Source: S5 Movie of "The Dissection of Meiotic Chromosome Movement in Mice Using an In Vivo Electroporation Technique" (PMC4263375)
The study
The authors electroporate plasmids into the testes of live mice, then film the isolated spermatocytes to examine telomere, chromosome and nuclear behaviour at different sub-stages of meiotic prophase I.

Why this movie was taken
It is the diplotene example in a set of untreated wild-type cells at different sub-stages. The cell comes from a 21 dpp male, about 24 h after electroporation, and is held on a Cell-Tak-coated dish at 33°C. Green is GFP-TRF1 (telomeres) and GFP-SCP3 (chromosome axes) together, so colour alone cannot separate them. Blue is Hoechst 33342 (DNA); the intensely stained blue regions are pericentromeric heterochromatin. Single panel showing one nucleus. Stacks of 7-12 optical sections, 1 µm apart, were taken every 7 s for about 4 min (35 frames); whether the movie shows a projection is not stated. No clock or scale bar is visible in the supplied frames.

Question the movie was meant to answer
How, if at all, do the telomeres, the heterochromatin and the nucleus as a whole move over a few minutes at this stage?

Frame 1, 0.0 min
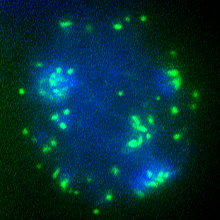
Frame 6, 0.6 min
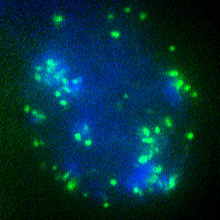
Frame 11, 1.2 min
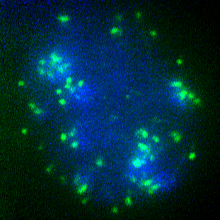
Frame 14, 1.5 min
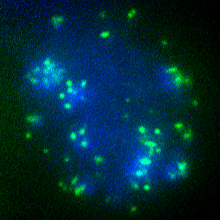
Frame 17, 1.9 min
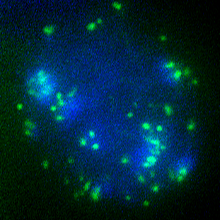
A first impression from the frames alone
A pericentromeric chromocenter divides in seconds-long steps and does not rejoin. Frames: one heterochromatin mass stretches by 0.6 min and becomes two adjoining bodies by about 1.2 min. These stay about a fifth of a nuclear width apart until about 2.5 min, then move to more than a third apart by about 2.8 min. The Hoechst bridge is lost and they stay apart to the end. Established: non-homologous pericentromeric clusters dissociate from late pachytene through diplotene, mostly known from fixed cells. Inference: live dissociation may be a long plateau followed by an abrupt break under opposed pulls, not gradual loosening. Light and Hoechst stress are an alternative cause.

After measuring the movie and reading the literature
Apparent chromocenter split is probably nuclear rolling
In one filmed sperm-precursor cell, two bright DNA clumps that seem to tear apart were probably never joined: their paths fit clumps on opposite faces of a slowly rolling nucleus, drawn on top of each other in a flattened image.

The test that would decide this, depth in the original z-stack, could not be run. What follows is one event in one cell, with depth inferred.

In mouse diplotene, pericentromeric clusters joining different bivalents are known from fixed material to come apart. The first reader thought this movie caught one breaking in steps.

The picture is as described. A large left mass (A) shows a second lobe (B) from frame 3. They stay 2.0-2.8 µm apart over frames 10-22, then reach 4.4-4.8 µm by frame 25 and remain there, with Hoechst between them falling to background. No obvious splice explains it.

Division is not the best reading. During the decisive 21 s four other markers move right with B, and L moves left with A; four more barely move. That suggests a roll, with near and far faces moving in opposite directions. On opposite faces of a sphere, A and B keep a constant angle of 107-111 degrees; on the same face the angle must grow from 12 to 46. A rotation fitted without A or B predicts A to 8-9 px if it is opposite, 18-19 px if not, and opposite faces won 24 of 25 jittered refits. B held its angles to C, X and T2. At lower right, E appears to cross X and emerge beyond it.

Several measurements pull the other way. The whole-set gain is modest (8.3 versus 9.5 px). A's residual is twice the marker error. A-C, assigned opposite, is not rigid (SD 7.5 degrees). Blur separates A from B but not E from X. The null was built after the result was seen. The paper also says diplotene rotation almost ceases, while my fit needs about 22 degrees. True dissociation therefore keeps about 15%.

By eye, masses also seem to join and part in 3 of 5 other movies: pachytene S1 and S4, and nocodazole S2. S2 is awkward, since rotation is reported suppressed there. None is a second diplotene cell.

The source paper follows this very body: Fig 4A arrows it on the merged mass at 0:00 and alone at 3:30, and traces a focus pair on it, as evidence of tight homologous centromere association. Splitting is not discussed in passages read. The nearest opened papers describe cluster dissociation in stained nuclei and live stepwise desynapsis of homologs. I score this as a probable projection artefact of low interest: a caution against reading chromocenter splits from this flattened movie.

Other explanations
(1) True same-face dissociation of a non-homologous pericentromeric cluster: about 15%. For: expected at this stage in fixed cells; foci of A and B adjoin in frames 6-12; no rejoining; A keeps an 8-9 px unexplained error. Against: A would need an independent slide of about 3 µm that happens to mimic a rigid opposite-face pair; B keeps its angles to C, X and T2, so B did not leave its neighbours.
(2) Bodies on the same side at different depths, with part of the change from rolling: about 5%. Not separable without z.
(3) Light or Hoechst damage: not tested. Nothing here requires it.
(4) Tracking or display artefact in 2D: excluded, the separation is visible by eye; the tracker failed only at frame 5.

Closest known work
Nearest: PMC8448346 (opened, passages): non-homologous pericentric heterochromatin dissociates from late pachytene in mouse, and this needs IGSF11. Same: the process proposed here. Differs: stained nuclei, no minute-scale timing in the passages read.
- PMC6823320 (opened, passages): chromocenters become smaller and more numerous by diplotene; what drives this is said to be unknown. Differs: spreads.
- PMC6096571 (opened, passages): live mCherry-SYCP3; diplotene desynapsis is discontinuous with brief resynapsis. Same: live and stepwise. Differs: homologous axes.
- PMC8699862 (opened, passages): pericentromeric links surprisingly stable in pachytene and diplotene spreads.
- PMC4263375 (source): same cell, same body traced.
Left as new: nothing biological is established. Five searches (23, 24, 25, 29, 38) showed no live report of chromocenter splitting in mouse diplotene, but this movie does not supply one.

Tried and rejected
- Automatic blue peak counts: many noise peaks, replaced by hand-seeded tracking.
- Nearest-neighbour GFP flow: mostly noise before frame 22, supporting only.
- Focus blur as a universal depth cue: separates A from B and C but not E from X.
- Individual marker faces from nine markers: too weakly separated to trust; only the A-versus-B contrast is used.
- Not attempted: Hoechst mass balance (projection type and display scaling unknown); a splitting rate in other movies, and the sphere test on them.

